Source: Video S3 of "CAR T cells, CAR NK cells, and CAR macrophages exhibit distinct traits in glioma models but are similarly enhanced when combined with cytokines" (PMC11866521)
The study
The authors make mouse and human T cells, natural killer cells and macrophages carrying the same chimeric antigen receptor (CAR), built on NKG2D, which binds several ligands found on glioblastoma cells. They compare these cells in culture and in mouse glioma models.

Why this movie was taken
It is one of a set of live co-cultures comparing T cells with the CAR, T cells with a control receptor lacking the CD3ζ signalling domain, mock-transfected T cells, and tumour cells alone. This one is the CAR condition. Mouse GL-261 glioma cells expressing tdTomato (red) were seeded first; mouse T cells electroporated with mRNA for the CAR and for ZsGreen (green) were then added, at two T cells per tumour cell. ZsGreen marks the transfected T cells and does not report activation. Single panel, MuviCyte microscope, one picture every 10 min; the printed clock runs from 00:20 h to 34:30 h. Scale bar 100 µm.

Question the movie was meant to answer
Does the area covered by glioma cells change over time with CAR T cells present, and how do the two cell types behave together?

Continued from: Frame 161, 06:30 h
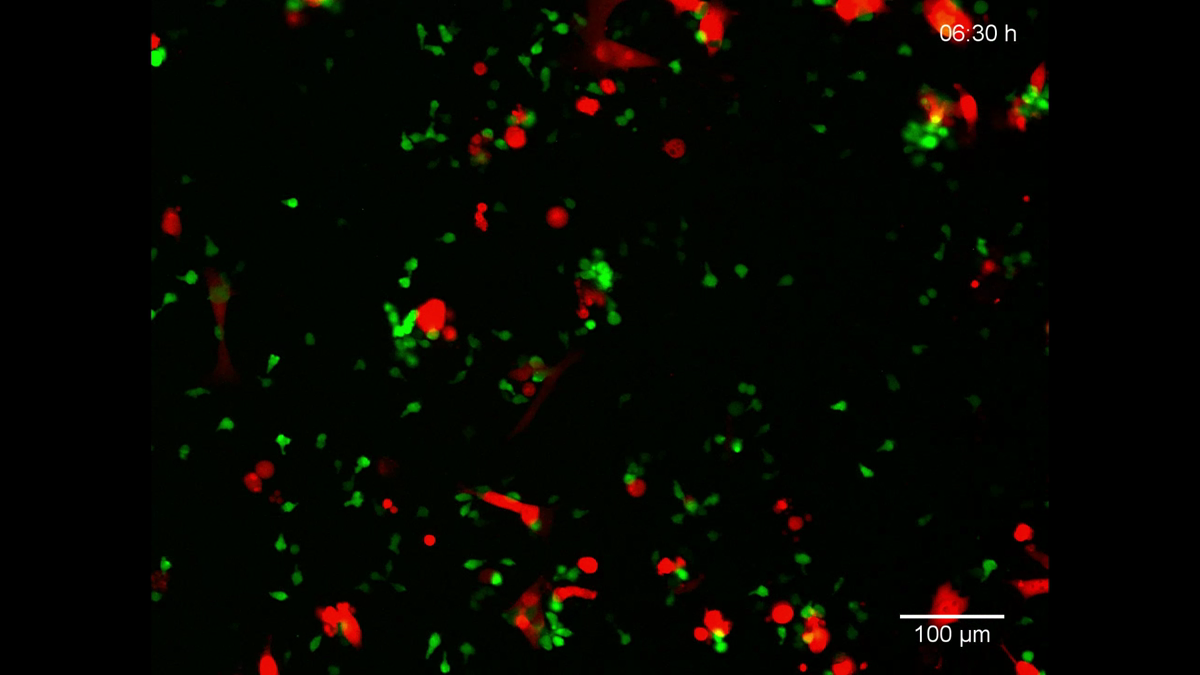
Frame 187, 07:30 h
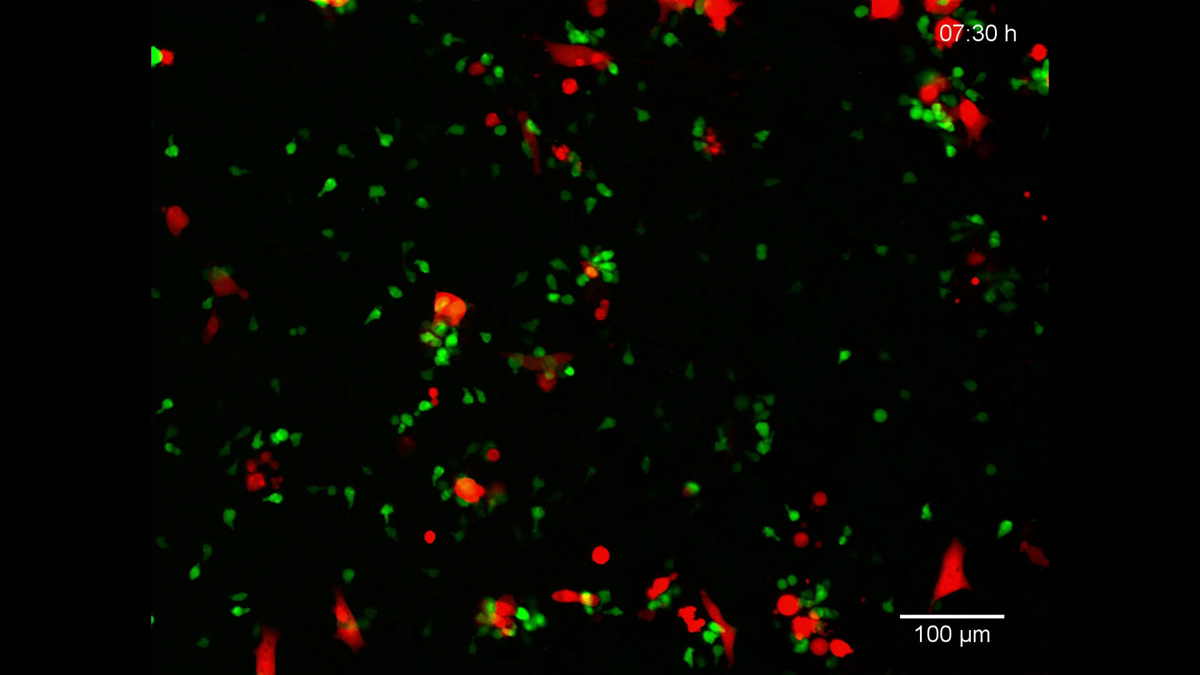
CAR T cells keep killing, but survival is now as evident as death. Below and right of centre, a rounded glioma cell carries a T cell from 06:30 h, turns jagged at 07:10 h and is gone from that spot by 07:20 h, which fits lysis, though detachment is possible. The re-anchored rod also fails: with T cells along it, it holds until 07:10 h, shortens by 07:20 h and is a compact, T cell-overlapped body at 07:30 h, so regained adhesion did not protect it. The paired spheres at left become a cluster of smaller bodies, favouring fragmentation over division.

Other cells recover. The lower-left lumpy body resolves into a spindle, so its rounding was reversible, and the cell beside the scale bar draws into a taut triangle. Left of centre, a bright body that had been compact among T cells for hours pushes out corners from 06:50–07:10 h and is square by 07:30 h, with T cells still bunched at its edge. Near the centre, one dim cell flattens as its spindle neighbour retracts. Repair of sublethal damage, or too few lytic hits, could explain survival. T cells remain bunched around the central debris.

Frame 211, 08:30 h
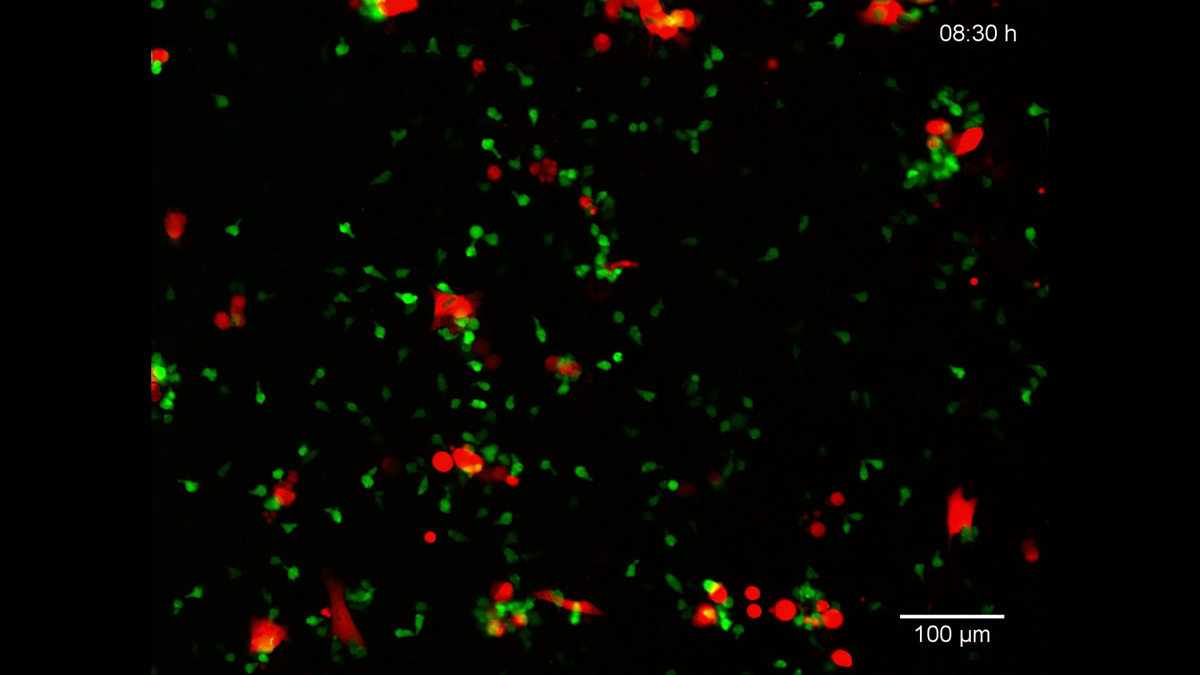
CAR T cells are again stripping dim, spread glioma cells from the dish, but rounding and re-spreading still compete. The dim central cell, with T cells along its body, breaks into rounded parts by 07:40 h and is a compact, T cell-wrapped body from 07:50 h onward. The dim cell toward the left edge, spread for hours, rounds between 07:40 and 07:50 h, stays whole to 08:20 h, then becomes separate bodies; division remains possible alongside fragmentation. At lower right, a spindle holds until 08:10 h, then joins a T cell cluster as compact bodies by 08:20 h, again pointing to sudden adhesion failure after contact.

The square cell left of centre instead tightens its corners and concave edges despite attackers beneath it. A short lower-central cell elongates to a spindle by 08:00–08:10 h, contracts at 08:20 h and extends again. It is a separate cell from the failed rod, whose remains stay as compact, T cell-wrapped bodies above it. Repeated sublethal injury with repair is possible, as is ordinary motility.

One isolated sphere loses its signal by 07:40 h without a T cell on it in the preceding frame. A very faint round residue stays exactly where it stood, so rupture in place fits better than drift.

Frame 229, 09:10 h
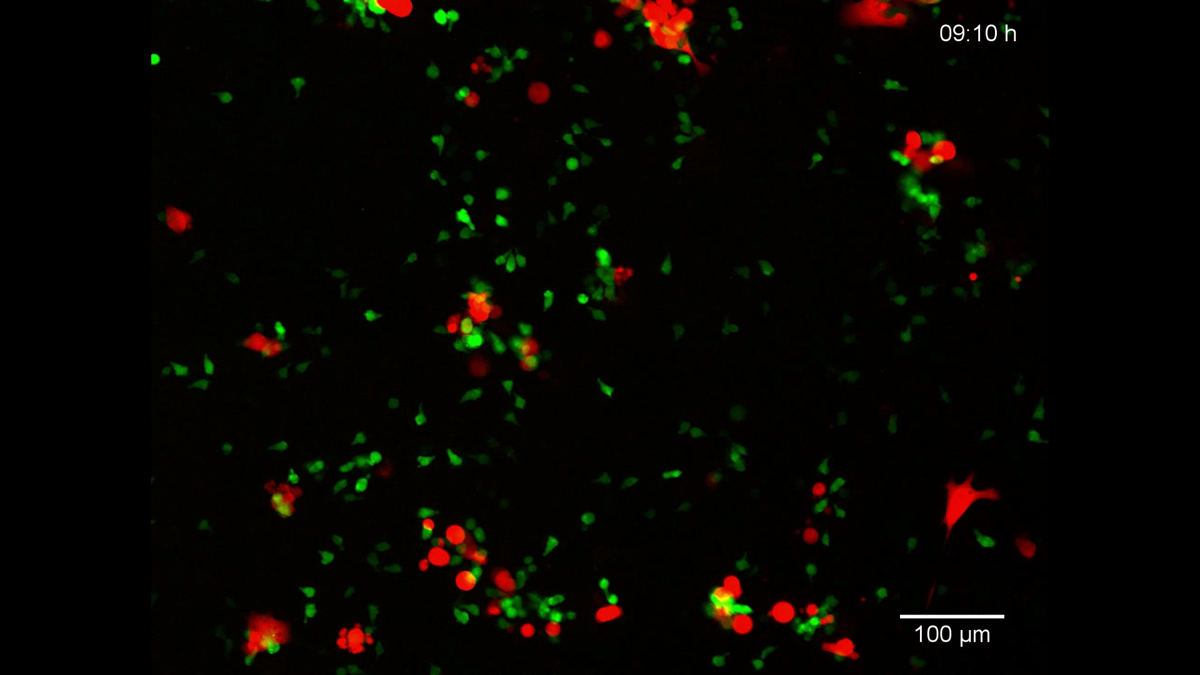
CAR T cells have now brought down three of the remaining spread glioma cells, including ones that had held under attack. The square cell left of centre still has its corners at 08:40 h, pulls into a wedge by 08:50 h and is a lumpy, T cell-wrapped body from 09:00 h, so its tightened edges earlier did not mean lasting resistance. The lower-left spindle, probably the one that recovered from a lumpy body, shortens, rounds by 08:50 h and becomes a cluster of blebs by 09:10 h. That looks like apoptosis, and with few T cells touching it by then, it may be executing a death programme triggered earlier. The lower-central spindle contracts under a T cell by 08:40 h but stays smooth, so its fate is open.

Rounded cells left of the lower-central rosette shift tens of micrometres toward it, consistent with lost anchorage and drift or T cell dragging. The cell beside the scale bar instead extends arms, despite a T cell near one tip at 09:00 h.

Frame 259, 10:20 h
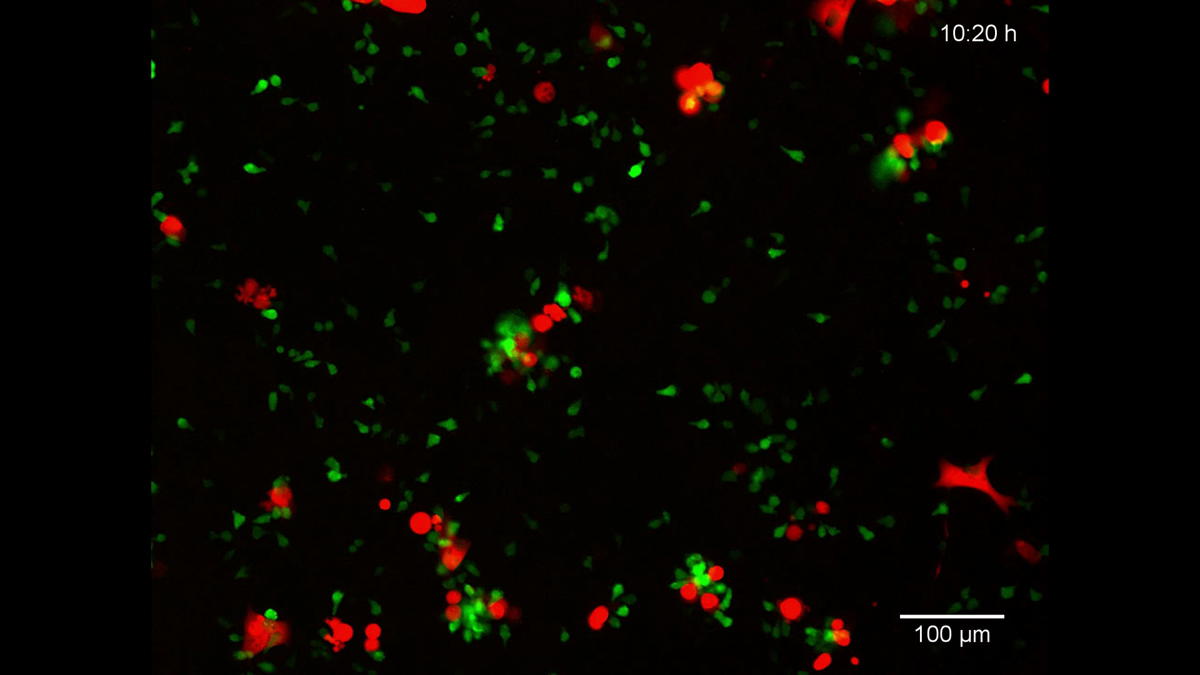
CAR T cells now gather into thick, multicellular rosettes, while most glioma cells have become loose bodies that no longer hold territory. In the central group, T cells around separate targets converge between 10:00 and 10:20 h into one larger mass, partly out of focus and so probably several cells deep; the right-hand and lower-central groups also bunch. Activated T cells elsewhere cluster through LFA-1 and ICAM-1, so T cell-to-T cell adhesion may add to retention by targets.

At the top, the tumour group pulls in its anchoring tail by 09:20 h, breaks into rounded bodies by 09:30 h and packs into a ball away from its original site. The left-hand body shifts and becomes a cluster of blebs by 10:00 h, favouring apoptosis. Several smooth spheres stay bright beside T cells, so neither rounding nor contact means prompt lysis.

The cell beside the scale bar stays spread and remodels its arms, and a polygonal cell persists at the upper edge.

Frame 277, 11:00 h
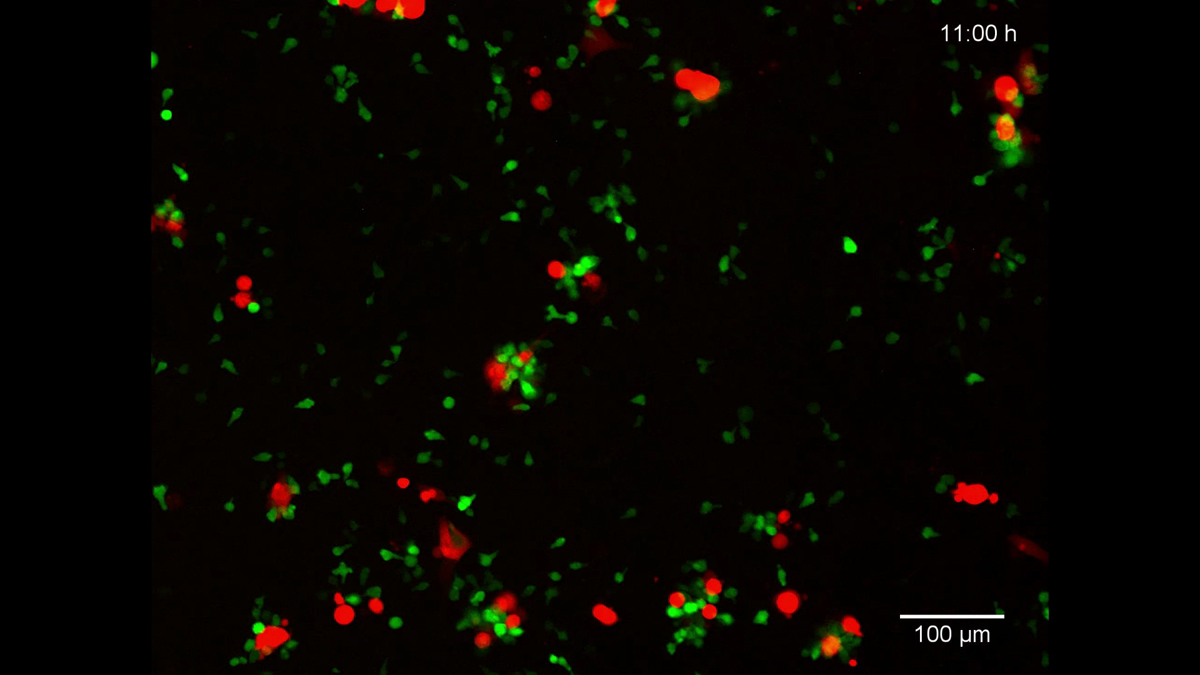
Adherent glioma territory has nearly gone: the last bright, well-spread cell has lost its grip. The cell beside the scale bar keeps its arms to 10:30 h, loses most of its tail by 10:40 h, contracts by 10:50 h and is a knobbly, blebbed body at 11:00 h. Few T cells touch it, so delayed apoptosis after earlier hits is plausible but unproven. The lower-left cell likewise contracts between 10:50 and 11:00 h, but among T cells. The upper-edge polygonal cell is gone by 10:30 h, perhaps retracted out of view.

A large smooth sphere, intact without obvious T cell contact at 10:50 h, is absent at 11:00 h: late lysis or drift. Its wedge-shaped neighbour instead flattens into a triangle, so recovery still occurs.

The central rosette loosens by 10:30–10:40 h, then tightens again, separate from the group above. The merger I described was therefore transient, which suggests that T cell adhesion there is dynamic. The upper-right cluster shifts as a unit, consistent with lost anchorage.

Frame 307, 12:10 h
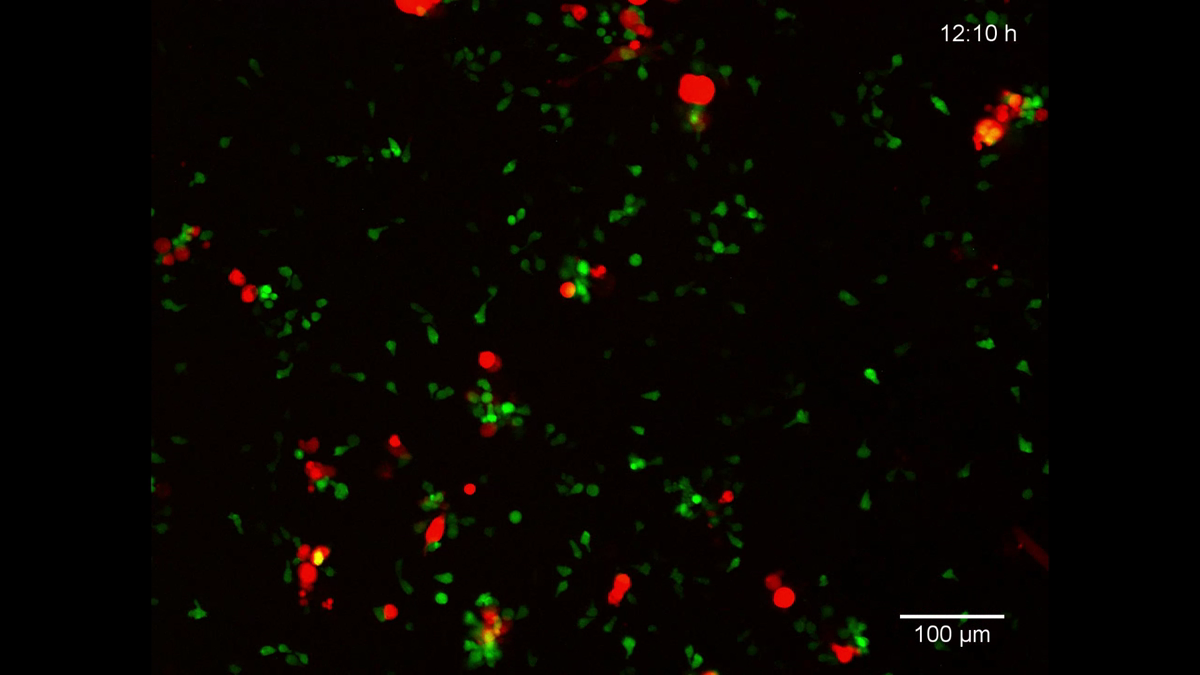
CAR T cells are still destroying individual glioma cells, but loss from view now also comes from drift. The blebbed body near the scale bar rounds up at 11:10 h and slides outward, out of the field by 11:30 h, and a lower rosette shifts toward the edge as a group, so lost anchorage can mimic lysis. At lower left, a budded sphere, intact at 11:30 h, leaves a dim haze and small fragments at 11:40 h, the haze gone by 11:50 h. This better fits membrane rupture with tdTomato escape.

The recovered triangular cell contracts into a tight spindle between 11:20 and 11:40 h, with T cells at its upper end, then holds.

As the central rosette shifts, a dim, spread cell appears beside it, thins and retracts by 12:00 h. This rosette, built around the fallen square cell and its dim neighbour, therefore still concealed at least one attached cell. At the top, another dim cell draws out a long tail among T cells, so a few glioma cells remain anchored.

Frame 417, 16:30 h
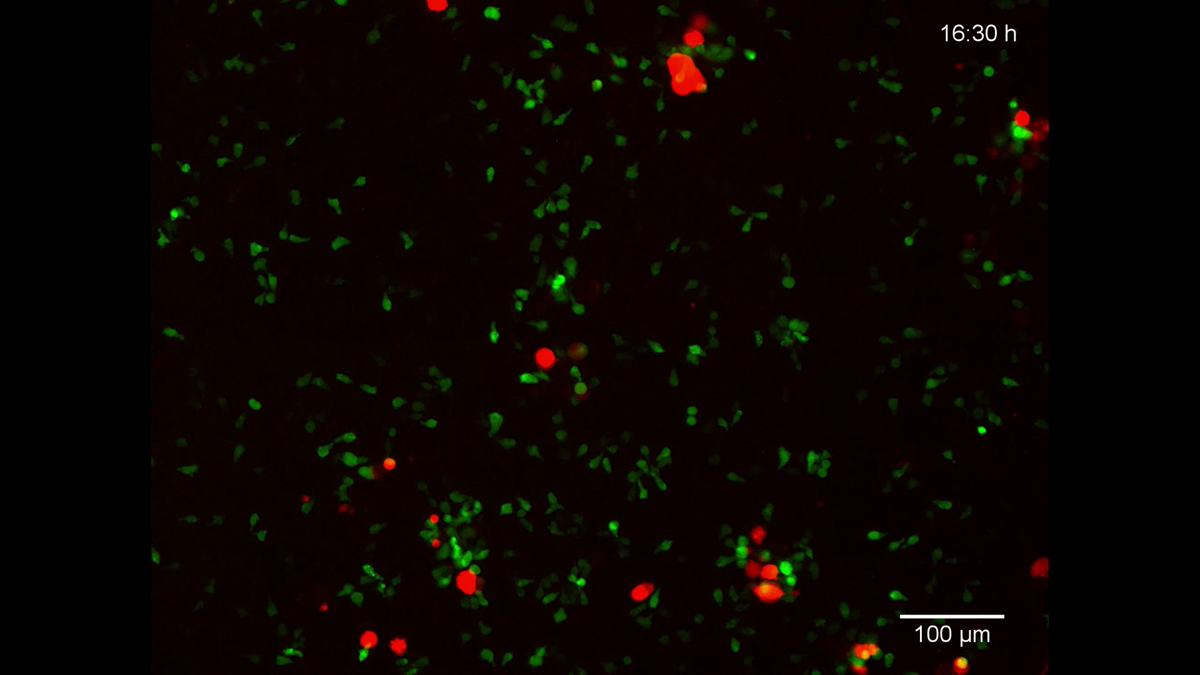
The glioma layer has given way to scattered, mostly unanchored bodies, while the CAR T cells stay motile and roughly double, from about 220 detected before 05:00 h to about 410. Proliferation, entry from outside the field or late settling could explain the increase; no division can be followed here. The tailed cell at the top retracts by 13:30 h.

Some bodies still rupture. The large lower-left mass rounds into a smooth sphere by 13:40 h, loses most of its tdTomato by 13:50 h and fades in place to a ghost over the next half hour. Targets in the central groups fade likewise. Others only move: the elongated body between the lower rosettes turns jagged by 12:50 h and becomes two spheres by 13:10 h, and the one that leaves by 14:10 h probably drifts into the central group, while the other stays bright.

Recovery has not ended either. Beside the lower-right group, a bright sphere sends out a tail at 15:40 h and spreads into a spindle about 75 µm long by 16:00 h, then contracts as T cells crowd it by 16:20–16:30 h. So loss of adhesion guarantees neither lysis nor permanent detachment.

Small star-like T cell clusters at 16:30 h contain little or no visible tdTomato, which supports T cell-to-T cell adhesion, although dim debris could still hold them.

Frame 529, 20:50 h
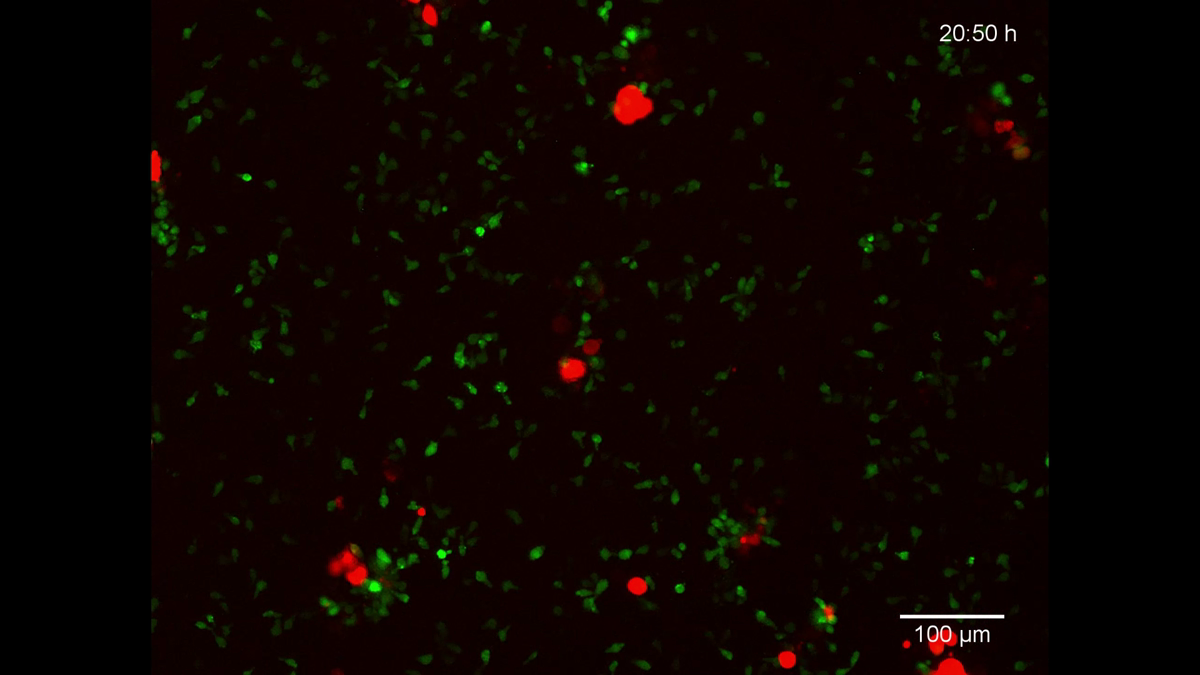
Killing has slowed to attrition of unanchored remnants, while polarised T cells continue to patrol the cleared ground. No broad glioma cell re-establishes territory, but some bodies still try to spread. In the lower-right group, the cell that had spread earlier pushes out a thin process again at 16:40–16:50 h and has withdrawn it by 17:10 h. From two bright spheres at the group's lower edge at 17:50 h, one lengthens into a spindle about 50 µm long by 18:30 h with T cells at its tip, shortens by 18:40 h, is blebbed at 19:00 h and then slides away. The group's other targets are dim remnants by 18:40–19:20 h, which fits lysis with tdTomato leakage.

The lower-left rosette instead shifts well over 100 µm along with its tumour bodies, as an unanchored clump would. Its main target is a smooth sphere at 17:10 h, forms a lobed mass with neighbouring bodies by 19:20 h, and separates into several bright bodies by 20:50 h, so hours of T cell contact have not emptied it. The top body rounds by 18:40 h and becomes lobed again at 20:50 h; cell-to-cell cohesion could shield its interior, but viability is unknown. Bright bodies arriving at the edges look like drift, not regrowth.

The typical T cell is now little more than half as bright as at its early peak, consistent with ZsGreen dilution and decay, so CAR levels may also be falling.

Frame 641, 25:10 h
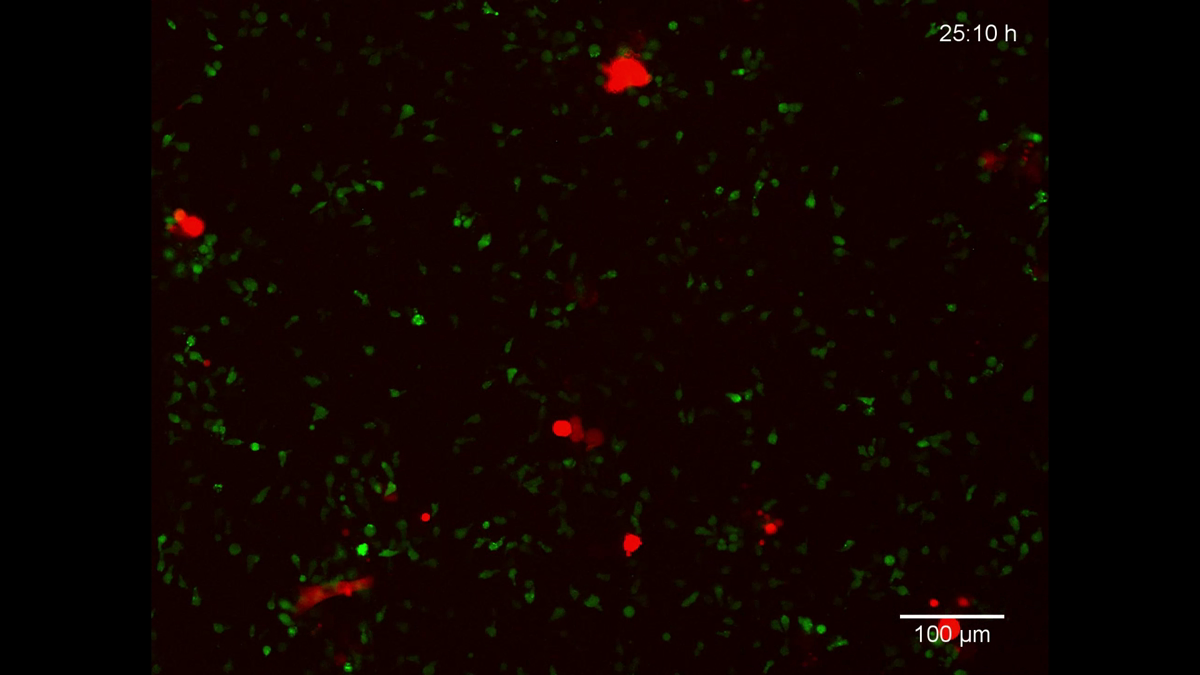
At least one glioma remnant regains adhesion as the CAR T cell rosette around it loosens. The lower-left bodies stay separate and rounded until 23:00 h and gather into a compact mass by 23:40 h. From 23:50 h one of them flattens out beneath a still-rounded companion, and by 24:20 h the companion has gone and a band about 65 µm long remains. It lengthens to almost 80 µm by 25:10 h. Such steady lengthening best fits renewed spreading by a cell whose membrane and cytoskeleton survived hours of contact, rather than a string of dying bodies. Falling CAR levels or T cell exhaustion could permit recovery, but neither is measured.

Elsewhere, attrition continues. The isolated smooth sphere, intact until 24:30 h, carries a T cell against it at 24:40 h and turns jagged in that same picture. It stays jagged, is displaced by 25:10 h and keeps its tdTomato, so contact injured or deformed it without rupturing it. The central bright body swings about with its dim ghosts, whereas the top mass, overlapped by T cells at 22:10–23:40 h, remains bright and becomes irregular. T cells are mostly dispersed and still polarised, so motility outlasts clustering.

